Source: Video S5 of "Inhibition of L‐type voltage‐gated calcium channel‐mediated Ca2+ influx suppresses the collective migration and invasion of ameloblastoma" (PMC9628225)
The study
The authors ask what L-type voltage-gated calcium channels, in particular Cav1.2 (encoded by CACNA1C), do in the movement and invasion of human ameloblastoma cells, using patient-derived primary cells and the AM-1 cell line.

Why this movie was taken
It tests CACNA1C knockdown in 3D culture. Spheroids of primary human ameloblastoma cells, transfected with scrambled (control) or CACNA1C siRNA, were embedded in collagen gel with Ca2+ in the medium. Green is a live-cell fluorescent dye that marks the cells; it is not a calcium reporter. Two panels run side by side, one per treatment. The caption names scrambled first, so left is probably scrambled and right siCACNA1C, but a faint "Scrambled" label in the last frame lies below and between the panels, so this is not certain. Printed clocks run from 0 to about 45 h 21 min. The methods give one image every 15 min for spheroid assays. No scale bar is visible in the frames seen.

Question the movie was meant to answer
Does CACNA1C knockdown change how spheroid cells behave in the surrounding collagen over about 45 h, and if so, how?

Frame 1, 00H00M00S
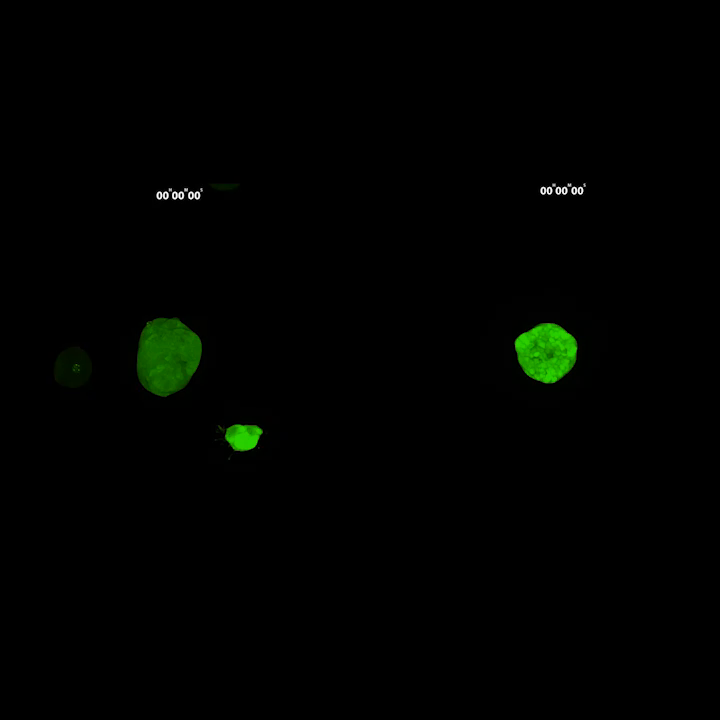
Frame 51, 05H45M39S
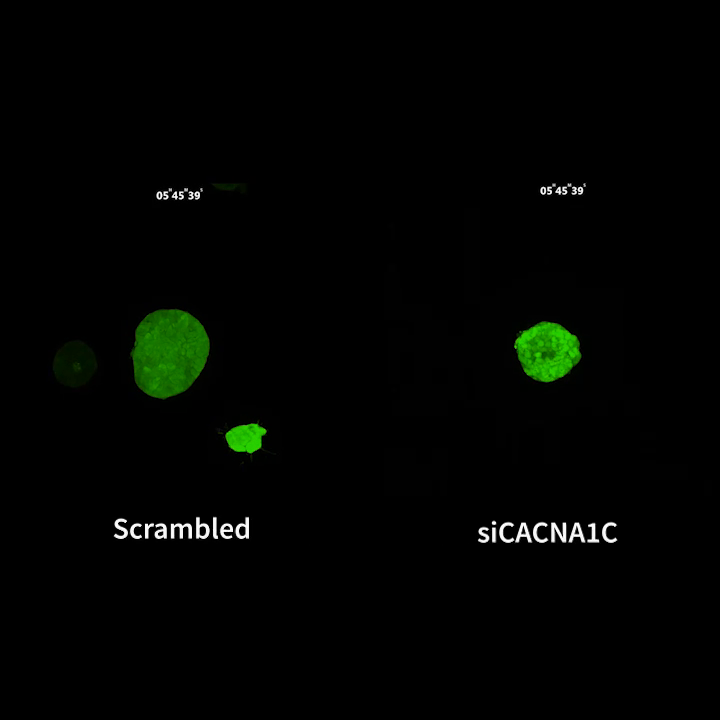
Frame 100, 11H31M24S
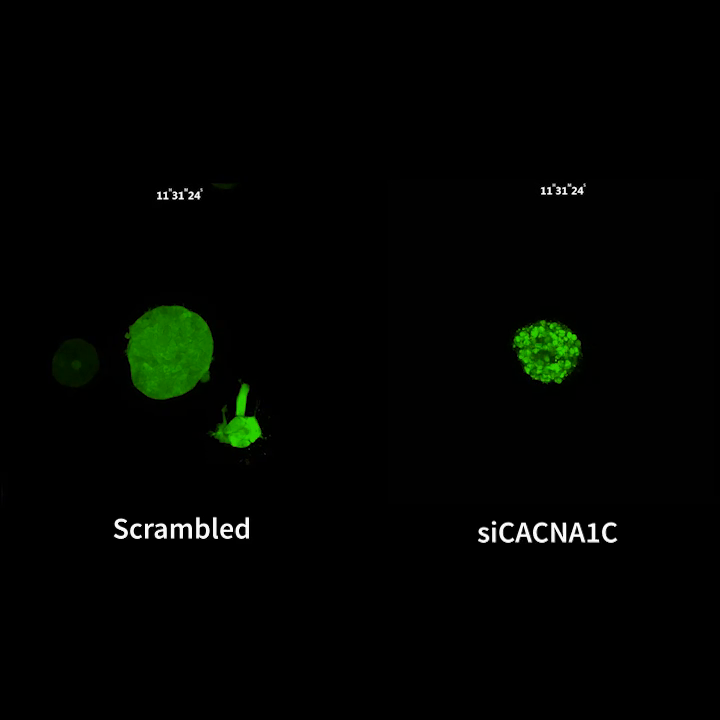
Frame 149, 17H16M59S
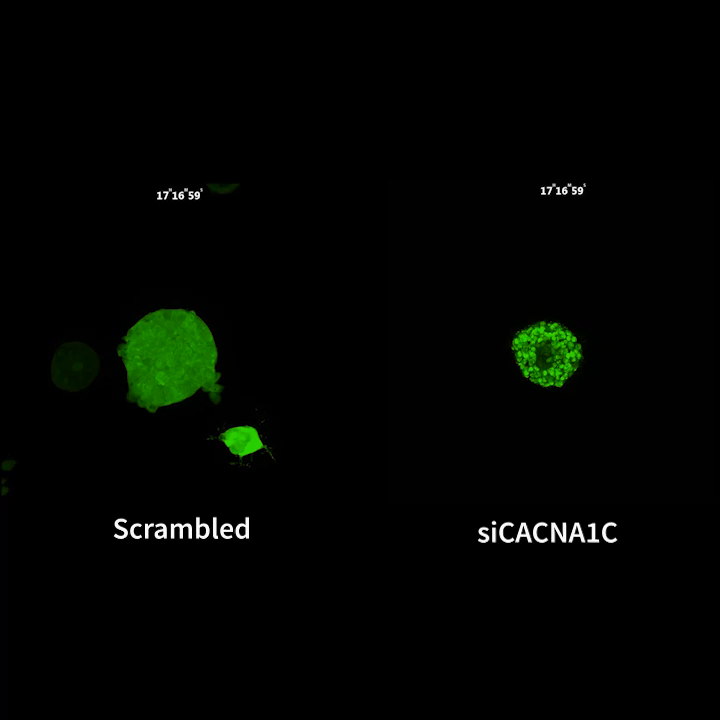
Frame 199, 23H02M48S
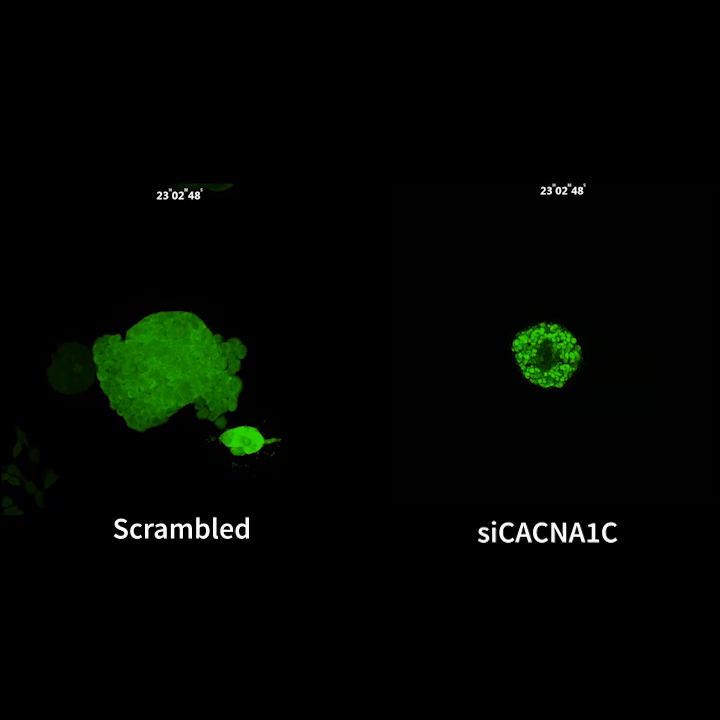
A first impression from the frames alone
Spread area seems too large for the starting volume: cells may swell or flatten as they leave, or divide more than seen. The mass ends at about fifteen times its starting projected area. From cell width in the close-ups, a roughly spherical start holds only about one third of the cells needed to tile the final area even as a monolayer. This is a coarse order-of-magnitude inference. Only a few divisions were noticed. Cells released into the lobes (frames 167-211) look larger and rounder than packed core cells, so decompression, water uptake, flattening or unseen depth could fill the gap. In other tumour models, cell swelling at the spheroid edge accompanies invasion. If Cav1.2 affects volume or proliferation, the knockdown contrast would not be purely motility.

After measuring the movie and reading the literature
Control tumour ball expands before cells leave it
In one movie, the main control tumour ball nearly doubled its outline in about 16 hours while still compact, which may account for much of its puzzling final spread, but the movie cannot tell whether it flattened, its cells enlarged or they divided.

What this movie cannot show comes first: it has no cell counts in depth, no cell volumes and no viability marker. The cause of the size changes is therefore untested.

The first reader asked how a small ball of ameloblastoma cells could cover so much ground. The area gain is real: 3,965 to 67,700 pixels, about 17 times. It is cut short by the edge of view and includes a swallowed neighbour. The suspected shortage of cells is not robust. With 18-20 um cells the start holds 37-50% of the cells a final monolayer needs. If packed cells are nearer 14 um, as they look by eye, the shortage disappears. If the clipped sheet is larger or several cells deep, it grows.

The useful finding is when size changes. The main ball nearly doubles its outline in about 16 h while mostly compact. Internal texture dilates with the outline, log-area +0.66 against +0.62, so threshold or focal drift is unlikely. A dim second control ball grows 1.65-fold by outline. A third, bright control cluster grows only 1.26-fold, hardly more than the single knockdown ball at 1.22-fold, although the knockdown ball changed very little in its first 8-9 h. Thus 2 of 3 control objects in one field show it clearly. None of three AM-1 spheroids does; the calcium-treated one shrinks about 12% before invading.

The expansion could be flattening, relaxation or true volume gain, depending on the unseen third axis. Its immediate start argues against division as the early cause. Dye evidence is mixed: mean brightness rises early, edge brightness later falls by a quarter and then steps up, so calibration is doubtful. Core texture width shrinks rather than grows, which speaks against cell enlargement. I favour relaxation or flattening followed by spreading with some division, at about 65%.

The reader's wider caution is fair. The knockdown cells round up around a dark centre and rearrange little, so poor viability may contribute, and earlier-named work links CACNA1C knockdown to lower Ki67 (PMC9440535). Fig 4H, which my area of 240-253 thousand um2 matches, need not measure motility alone.

The source paper plots the area gain but, in what I read, not the early expansion. Glioblastoma spheroids expanding before migration under a drug are the nearest event (PMC11069407). What remains new is small: timing in two control objects of one field.

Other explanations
(1) Division supplies the cells. FOR: 45 h allows one or two rounds; PMC9440535 reports lower Ki67 after CACNA1C knockdown; S3 scrambled peak counts rise 150 -> 399, knockdown fall 415 -> 336 (uncalibrated, starting densities differ, migration possible, and scrambled first fell to 105). AGAINST: too slow for the first 3 h. Not tested by counting mitoses. Main source of late area: about 35%.
(2) Cell swelling. FOR: texture dilation; edge dye falls 100 -> 76 between frames 85 and 281, as dilution, division, thinning or bleaching would give. AGAINST: mean dye rises in the dilating phase; core autocorrelation width falls from at least 5.5 to 4.4 px instead of growing (affected by changing contrast); late cells stay about 9-11 px by eye. About 15%.
(3) Focus, threshold or zoom artefact. AGAINST: thresholds agree and texture follows the outline. A left-panel stage or focus effect is not fully excluded; the dim neighbour brightens too. About 7%.
(4) Start elongated in z. Untestable; about 20% as a contributor.
(5) Knockdown contrast includes loss of viability. FOR: rounding, debris, a dark centre, little rearrangement (8-step correlation 0.57-0.60 during break-up, then 0.67-0.97; control falls below 0.35 after frame 119). AGAINST: no death marker; junction loss could round cells. About 50% that death contributes.

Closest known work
Nearest for the gene: PMC9440535 (opened in passages), Cav1.2 promotes ameloblastoma proliferation; knockdown lowers Ki67. It already makes the point that knockdown is not purely a motility change.
Nearest for the event: PMC11069407 (opened in passages), glioblastoma spheroids in collagen expand before migration when treated with YU252, while controls contract. Same: compact expansion before cells leave. Different: here untreated control spheroids expand.
PMC7708487 (opened in passages): peripheral cells of growing mammary clusters swell; 3D volume measured there, not here.
PMC12442610 (opened in passages): active wetting, a 3D mass spreading as a cohesive sheet.
PMC5715246 (listed only): ameloblastoma collective invasion.
Left as new: only the timing of compact expansion in primary ameloblastoma spheroids, in 2 of 3 control objects of one field.

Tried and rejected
Autocorrelation cell size: core width fell from at least 5.5 (at the range limit) to 4.4 px, opposite to cell enlargement; most late lobes gave no value. Dim spheroid: first measurements returned zero, wrong seed, repeated; its texture was not tracked. S3 isolated-cell area: 4-22 cells per frame on the left, 26-61 px, no steady trend. S3 peak counts: uncalibrated. Integrated dye rises about 21x, unusable as a cell count without exposure and projection data. Mitoses not scored.

